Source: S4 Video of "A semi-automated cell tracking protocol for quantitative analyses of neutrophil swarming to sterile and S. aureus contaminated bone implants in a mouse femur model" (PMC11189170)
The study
The authors put a sterile or a bacteria-contaminated L-shaped titanium pin through the femur of living mice, film the marrow beside it by two-photon microscopy through an implanted lens while the mice are anaesthetised, and develop a workflow (Trainable Weka Segmentation, then TrackMate) to track cells.

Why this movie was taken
It applies the tracking to both host cells and bacteria next to an infected pin, 2 hours after implantation. Left panel: neutrophils of a Catchup mouse (tdTomato, red). Right panel: USA300 methicillin-resistant S. aureus (EGFP, green). Circles and lines are overlaid detections and tracks; the meaning of their colours is not stated. Neutrophils and bacteria displaced by less than 16 µm are left untracked. Frames are maximum projections of a 60 µm deep stack, drift-corrected, taken every 30 s for 30 min (60 frames). No clock is printed. Scale bar 100 µm.

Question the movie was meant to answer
How do neutrophils and bacteria each move near the infected pin, and is there any spatial relation between their paths?

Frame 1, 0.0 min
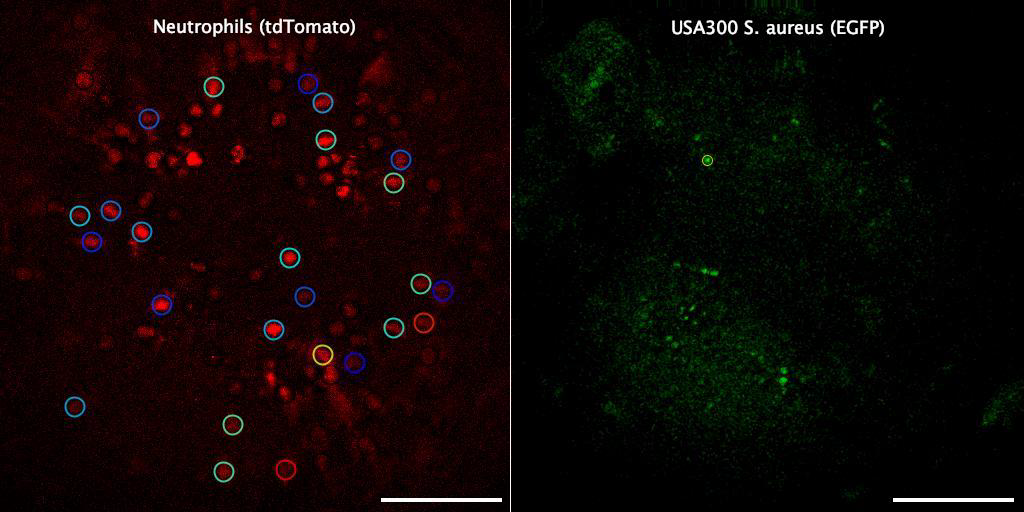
Marrow neutrophils beside a contaminated pin are meeting staphylococci two hours after implantation. Marrow makes and stores neutrophils, and in other infected or injured tissues they crawl toward bacterial products, complement fragments and chemokines, then engulf microbes. In Catchup mice, tdTomato marks Ly6G-expressing cells, mainly neutrophils. S. aureus has no flagella, so any long displacement should come from a carrier cell, fluid flow or tissue movement. Comparing both sets of paths tests for carriage.

Neutrophils already populate the field, mostly as rounded cells about 10 µm across, some crowded in groups and others scattered through sparser marrow. About two dozen are circled; given the 16 µm filter, these should be the cells that travel, while many bright grouped cells are left out, so the population is probably part motile, part stationary.

EGFP forms a few compact spots over a diffuse haze. Several spots, and the bright patch at one margin, also give signal in the tdTomato channel, so they may be autofluorescent rather than bacterial; other spots are probably clumps, as single cocci are only about 1 µm wide. Only one is circled. The two panels are about 5 µm out of register here; aligned, this spot lies on a bright, uncircled neutrophil, about 4 µm from its centre. Uptake or attachment is possible, but the 60 µm projection could also superimpose separate objects. One frame cannot show movement.

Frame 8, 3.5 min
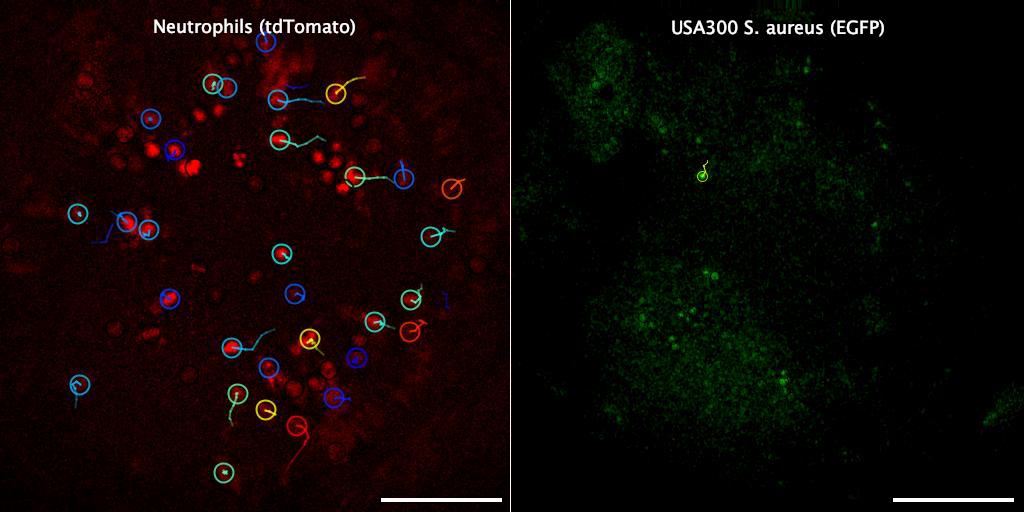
Some neutrophils are now crawling through the marrow while close neighbours stay put, so the movement is cellular rather than whole-tissue drift. The fastest cover nearly 40 µm in 3.5 min, roughly 10 µm/min. That is well above the 1.5 µm/min reported for neutrophils in resting marrow and similar to speeds in inflamed tissues [PMC7683517]; actomyosin probably powers it. Several on one side of the field travel the same way, toward its interior, and a few from the lower margin also head inward. That suggests a shared attractant or guiding structure, but other cells only jiggle or turn, and the pin's position is not shown, so chemotaxis is unproven.

The tracked S. aureus spot creeps about 5 µm over 2.5 min, then shifts some 7–9 µm by 3.5 min. With the panels aligned, the bright neutrophil beneath it moves about 7 µm the same way in that last minute, and the spot stays within about 3 µm of the cell's centre. This fits a neutrophil carrying bacteria inside or on its surface, though projection could still superimpose them. Several other spots remain nearly fixed, but some also glow in the tdTomato channel, so autofluorescent tissue is as likely there as stuck bacteria.

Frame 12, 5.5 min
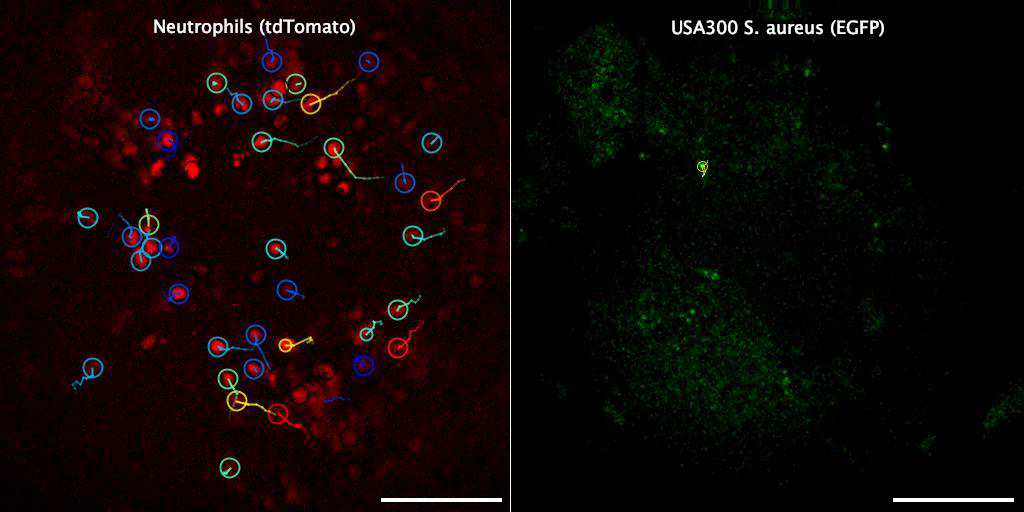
Neutrophils keep converging loosely on the inner marrow, now from several sides. Cells from the flank noted earlier still crawl inward, and a few on the opposite flank creep the other way, which argues against flow or residual drift sweeping everything along. The quickest covers about 30 µm in 2 min, bending its path as it passes a group of stationary neutrophils. It is probably steering around cells or matrix, or following a local cue. Another fast cell has nearly stalled, so crawling is stop-and-go. On the opposite flank, a few tracked cells bunch together; this might be early clustering, but it is too small to call swarming.

The tracked S. aureus spot reverses about 8 µm, mostly between 4 and 4.5 min, while the tdTomato body beneath it lengthens. With the panels aligned, the bacteria end at one edge of that body, and its brightest part lies about 10 µm away by 5.5 min. This weakens carriage by the whole body, but two touching neutrophils starting to part, one of them holding the bacteria, would look the same. The crawling neutrophils do not gather at this spot.

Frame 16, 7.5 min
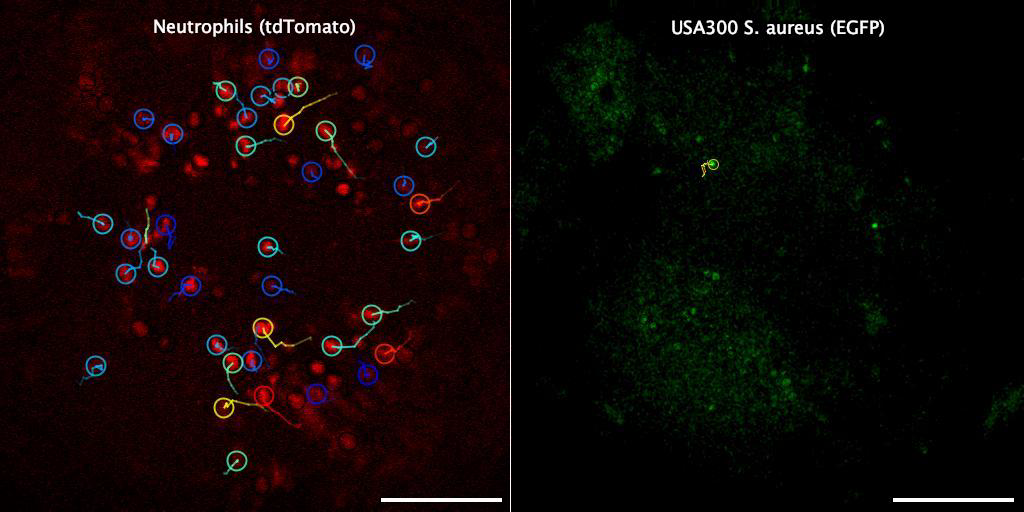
The tracked S. aureus and a small neutrophil directly beneath it now move together, which revives the carriage explanation weakened in the last note. From 6.0 min the lengthened tdTomato body appears as two, 11–13 µm apart, so it was probably two touching neutrophils. The bacteria and the one beneath them barely shift until 6.5 min, then both travel about 7–9 µm in much the same direction by 7.5 min, while the other does not follow. Non-motile bacteria matching a cell's timing and direction are probably inside it or on its surface, though projection cannot say which.

Crawling continues in bursts. Some cells cover about 30 µm in 2 min, while earlier fast ones slow or nearly stall. One apparent leap near the lower group is suspect: the track lands on a neighbouring neutrophil whose own circle vanishes, so identities were probably swapped.

The small bunch noted earlier loosens as its members leave in different directions, arguing against early swarming there. The travelling neutrophils still do not converge on the tracked bacteria.

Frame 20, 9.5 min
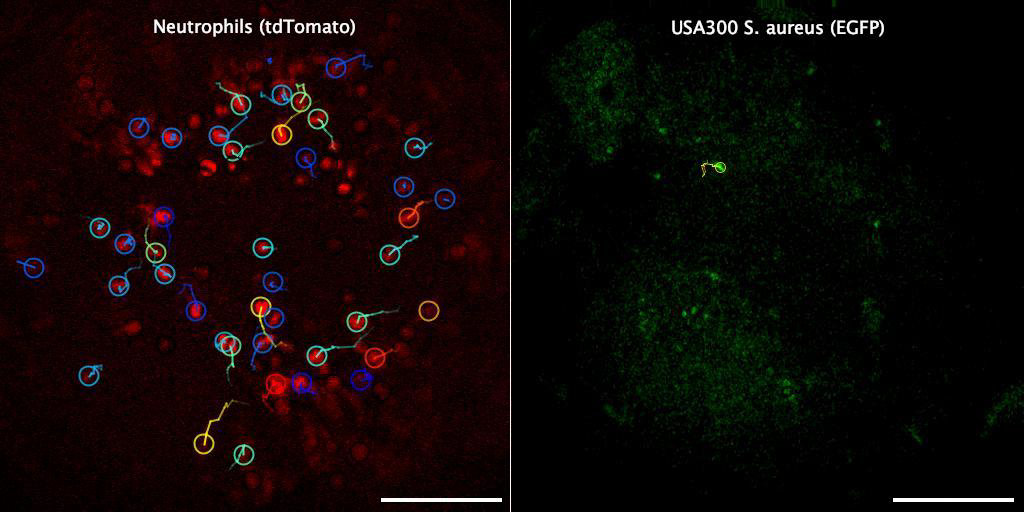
The tracked S. aureus and the neutrophil beneath it again share a pause and a step: both stay nearly still until 9.0 min, then shift the same way, the bacteria by about 4 µm. This second match strengthens the case for carriage. At 9.5 min a dark gap crosses the nearby tdTomato. With the panels, still about 4 µm out of register, brought into line, the EGFP lies over one tdTomato body rather than in the gap. A gap between two touching neutrophils therefore fits better than a phagosome excluding the label.

Other neutrophils remain far more mobile. Cells on the flank noted earlier crawl another 14–20 µm inward, while one at the lower margin travels about 35 µm outward, so movement is not uniformly inward and local cues or random search probably contribute. Two pairs near the lower group draw close, too few to call swarming. Travelling cells still do not gather at the tracked bacteria. New circles may be cells entering the imaged depth or simply new detections.

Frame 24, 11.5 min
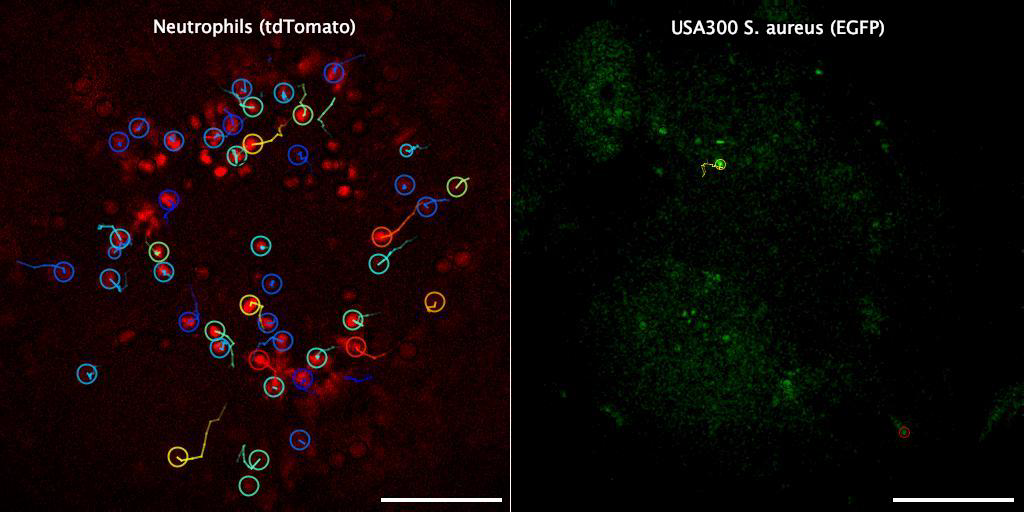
The tracked S. aureus stays with its own small neutrophil while a neighbouring neutrophil withdraws. The neighbour moves from about 10 to 15 µm away between 10.5 and 11.5 min, and with the panels aligned the bacteria remain within about 2 µm of the centre of the cell that stays. That separates a likely carrier from a bystander, although the pause itself adds little proof of carriage.

Elsewhere, neutrophils still crawl inward from opposite flanks, the quickest covering about 27 µm in 2 min, and a cell in the lower group joins them. Others turn: the outward-moving cell at the lower margin veers sideways, probably by redirecting its leading edge. One neutrophil crawls about 25 µm and ends nearer the tracked bacteria, but one approach does not show recruitment. A second S. aureus detection appears near the outer margin, on a faint, elongated EGFP patch roughly 15 µm long, without an obvious bright neutrophil beneath it; its movement cannot yet be judged.

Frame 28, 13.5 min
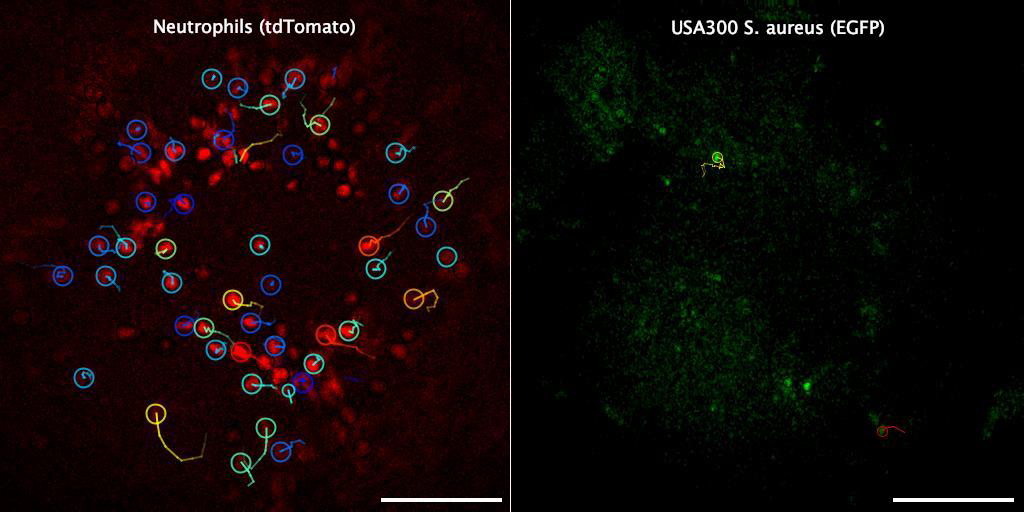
The second tracked S. aureus signal is now travelling, covering about 19 µm inward in fairly even steps. That is roughly 9 µm/min, within the crawling range of neutrophils here, and a non-motile bacterium needs something to move it. No tracked neutrophil accompanies it, so a dim neutrophil, another phagocyte or local fluid flow could be responsible. It stays a faint, elongated patch far larger than one coccus, so an autofluorescent cell is also possible.

The first S. aureus spot shifts slightly, then moves back about 10 µm after 12.5 min. The neutrophil beneath makes a similar excursion while its neighbour moves separately, which favours bacteria held by that cell.

At the lower margin, the neutrophil that veered sideways turns inward, covering about 40 µm in 2 min, so cells can reverse course without stopping. Near the first bacteria, two tracks end although bright cells remain, probably lost detections in a crowd. An untracked EGFP spot brightens over the lower neutrophil group, perhaps bacteria coming into view. The streak beside it has been there from the start and also glows in the tdTomato channel, so it is probably autofluorescent.

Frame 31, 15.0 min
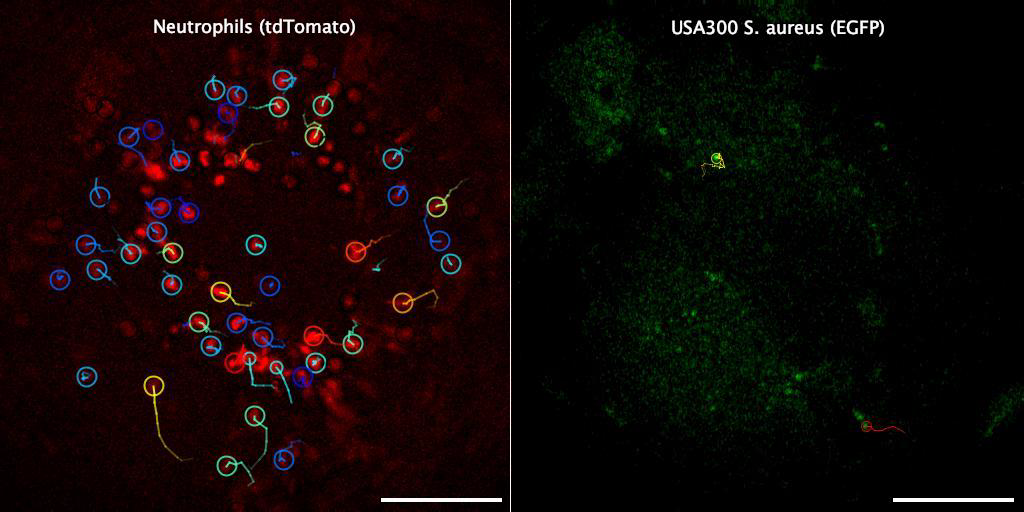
Neutrophils are packing more tightly into the lower group. Two crawl about 21 µm into it from below in 1.5 min, a third edges in from the flank by about 10 µm, and by 15.0 min several tdTomato bodies blend. Neutrophils in other infected tissues cluster by relaying signals such as LTB4, but three arrivals could equally be traffic through a crowd, and individual tracks there are now less reliable. One EGFP spot lies beside this group, so a local bacterial cue is possible; the streak next to it is probably autofluorescent. The spot fades after 13.5 min, more likely from depth shifts than from killing this fast.

The second tracked S. aureus signal keeps its pace, another 14 µm inward, still without an evident neutrophil over it. A dim strand of tdTomato now runs from a brighter neutrophil toward the inner end of the EGFP patch. It could be a stretched host or merely a neighbour, and an autofluorescent cell also remains possible. The first tracked bacteria show no net movement.

The fast neutrophil at the lower margin slows as it heads inward.

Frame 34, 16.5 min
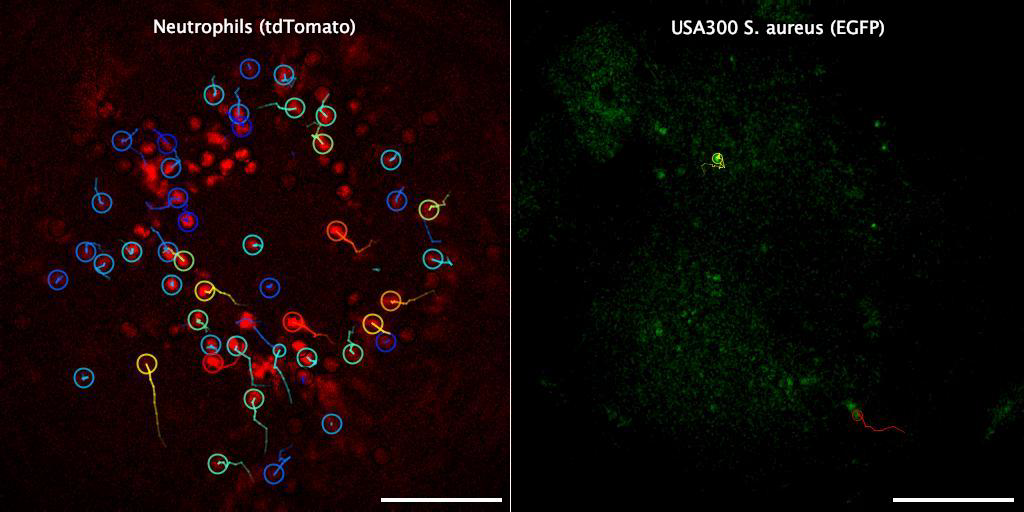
The lower neutrophil group is exchanging members rather than simply packing tighter, which weakens the idea of early swarming. Two neutrophils along its inner edge close from about 25 to 16 µm and then blend into one tdTomato body, probably by contact or overlap in depth. A third crawls about 20 µm toward them in two bursts, yet another leaves the crowded core, moving about 18 µm outward. Cells seem to be passing through, as expected if guidance is local or weak.

Inward crawling from the flank noted first continues. One neutrophil there has turned, probably by redirecting its leading edge, and covers about 23 µm at a steady 15 µm/min, while two neighbours follow more slowly.

The second tracked S. aureus signal slows a little, moving about 11 µm. A dim neutrophil is newly detected about 15 µm away, too far to be called its carrier yet. The first tracked bacteria remain parked, and travelling neutrophils still do not gather there.

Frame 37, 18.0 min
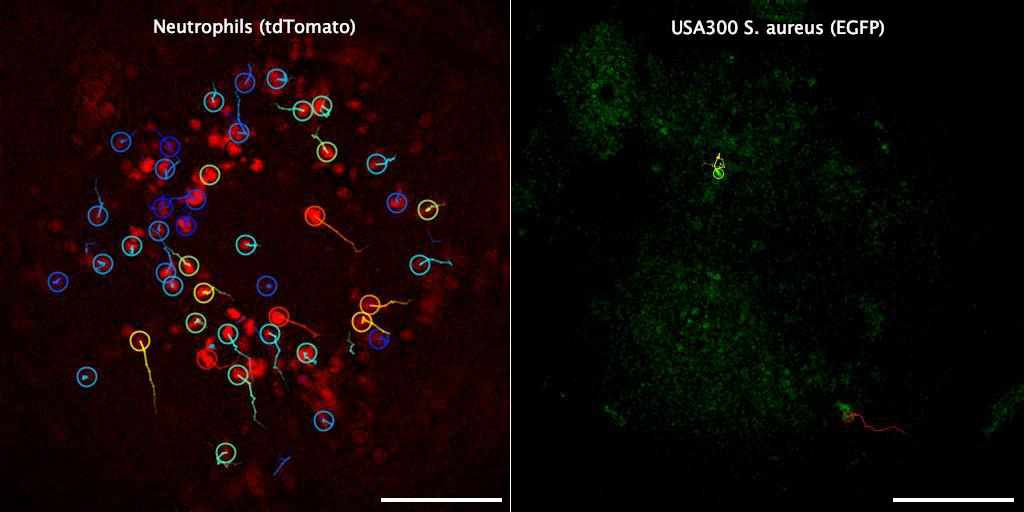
The first tracked S. aureus leaves its parked position in step with a bright neutrophil, the strongest support yet for carriage. After lingering within about 10 µm for some eight minutes, both shift about 12–14 µm inward in successive steps; at 18.0 min the cell is newly circled and the bacteria lie about 6 µm behind its centre, toward its trailing edge. A non-motile coccus sharing a crawling cell's path is probably inside it or on its surface. The cells are crowded here, so a change of host at departure cannot be excluded.

The second tracked S. aureus slows again, covering about 8 µm. The dim neutrophil nearby moves roughly 7 µm and the gap narrows from about 15 to 10 µm, so the two may be converging, although a shared route is also possible; a neutrophil closer to the lower group does not follow.

Elsewhere, one flank neutrophil crawls 21 µm straight into the sparse inner marrow, and another enters the lower group from below by about 24 µm. At that group's inner edge, a blended tdTomato body resolves into two by 17.5 min, suggesting brief contact or overlap rather than stable clustering.

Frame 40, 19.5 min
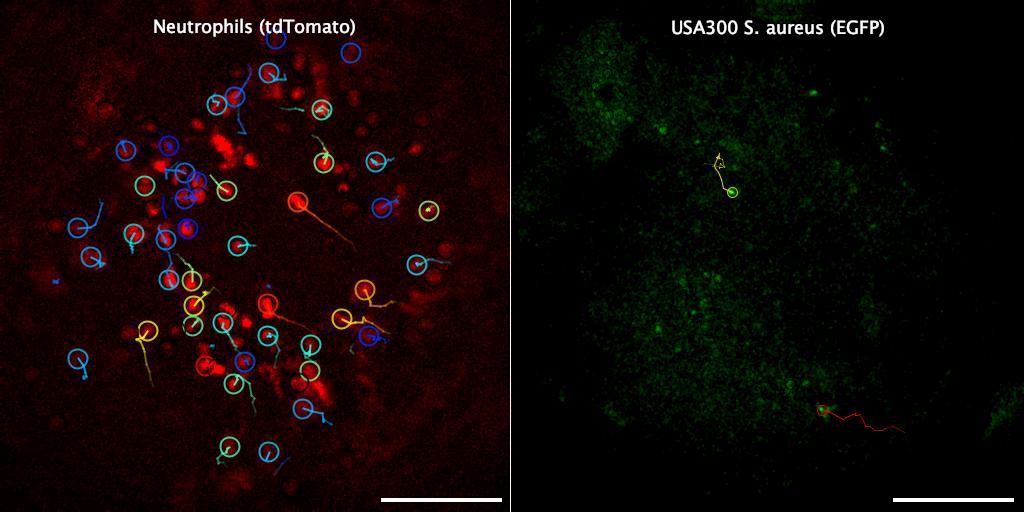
The first tracked S. aureus are now travelling with their neutrophil rather than shifting occasionally. Both cover about 19 µm inward in 1.5 min, bacteria and cell stepping in the same general direction while nearby neutrophils barely shift, so tissue drift is unlikely. The bacteria trail the cell centre by about 6 µm, which places them at its rear, on the surface or just inside. At roughly 13 µm/min the cell crawls as fast as many neutrophils without EGFP spots, so its load does not visibly slow it.

The second S. aureus track advances about 22 µm, but its jump between 18.5 and 19.0 min probably lands on a brighter companion patch. The dim neutrophil moves about 20 µm the same way and closes to about 6 µm, and from 19.0 min faint tdTomato overlaps the EGFP signal itself. A dim neutrophil is now a plausible carrier, which my earlier dismissal did not allow for, though coincident routes and an autofluorescent cell remain possible.

Flank neutrophils keep crawling inward, while most of the lower group mills locally.

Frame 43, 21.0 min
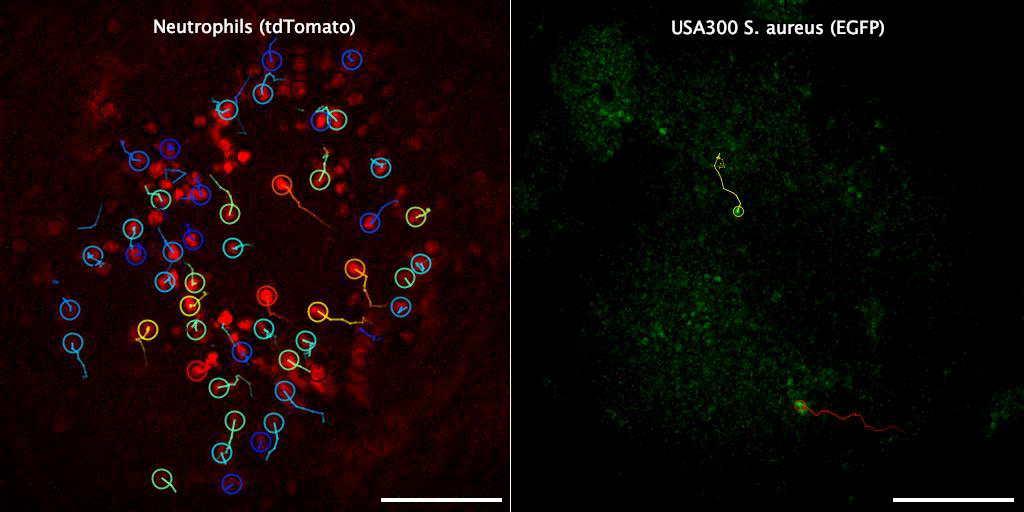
A neutrophil keeps hauling the first tracked S. aureus inward, and the two now turn together as well. Both cover 17–20 µm at about 12–13 µm/min and bend the same way after 20.5 min, with the bacteria staying about 4–6 µm from the brightest part of the cell. A shared change of heading is hard to explain by chance overlap in depth, so carriage looks likely, though uptake versus surface attachment remains unresolved.

The second S. aureus signal advances another 19 µm. The dim neutrophil stays within about 6 µm until 20.5 min, then steps some 12 µm toward the lower group while the bacteria continue sideways, widening the gap to about 10 µm. That loosens the pairing but does not end it.

Two lower-margin neutrophils surge 13–14 µm inward in the same half-minute, and others crawl inward from the opposite margin. Because the two margins move in opposite directions, bulk tissue movement cannot explain both. A central attractant or guiding structure is possible, but neither tracked bacterial signal is an evident focus.

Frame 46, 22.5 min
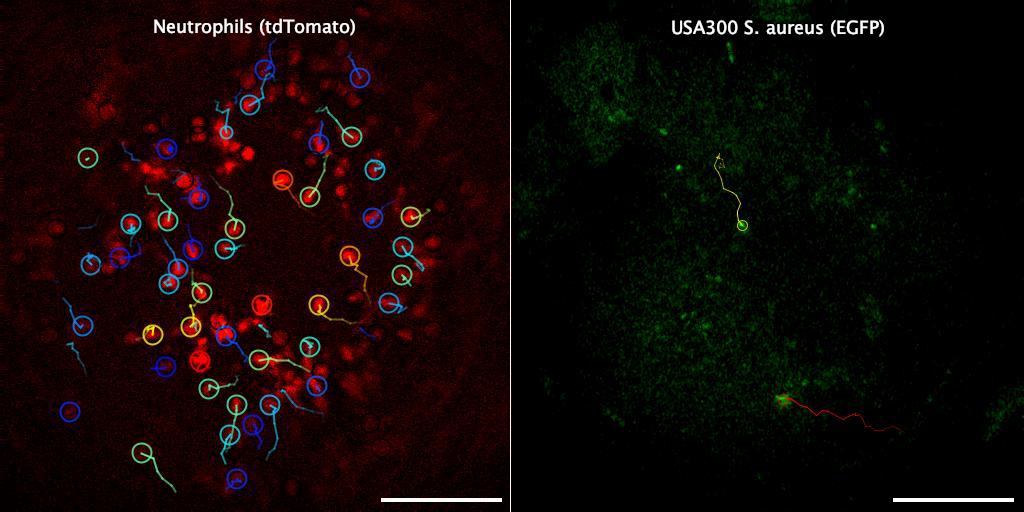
The neutrophil carrying the first tracked S. aureus keeps crawling inward but more slowly, and its cargo slows with it. Cell and bacteria cover about 13 and 12 µm, roughly 8 µm/min, with the bacteria still about 6 µm behind the cell centre. A shared change of speed, added to the shared turn, makes carriage the best reading; inside versus surface remains open.

The second S. aureus signal advances another 15 µm. With the panels aligned, its EGFP stretches along the edge of the dim neutrophil at 21.5–22.0 min, about 6 µm from the circle's centre, until that cell's track ends. The dim neutrophil therefore remains a possible carrier. A neutrophil crawling up from the lower margin also meets their path, closing from about 20 to 6 µm. That could be interception, handover or crossing at different depths, and it cannot explain the earlier transport.

Other neutrophils still migrate independently: one crosses 25 µm into the lower group in bursts, and another crawls about 27 µm inward from the outer lower margin.

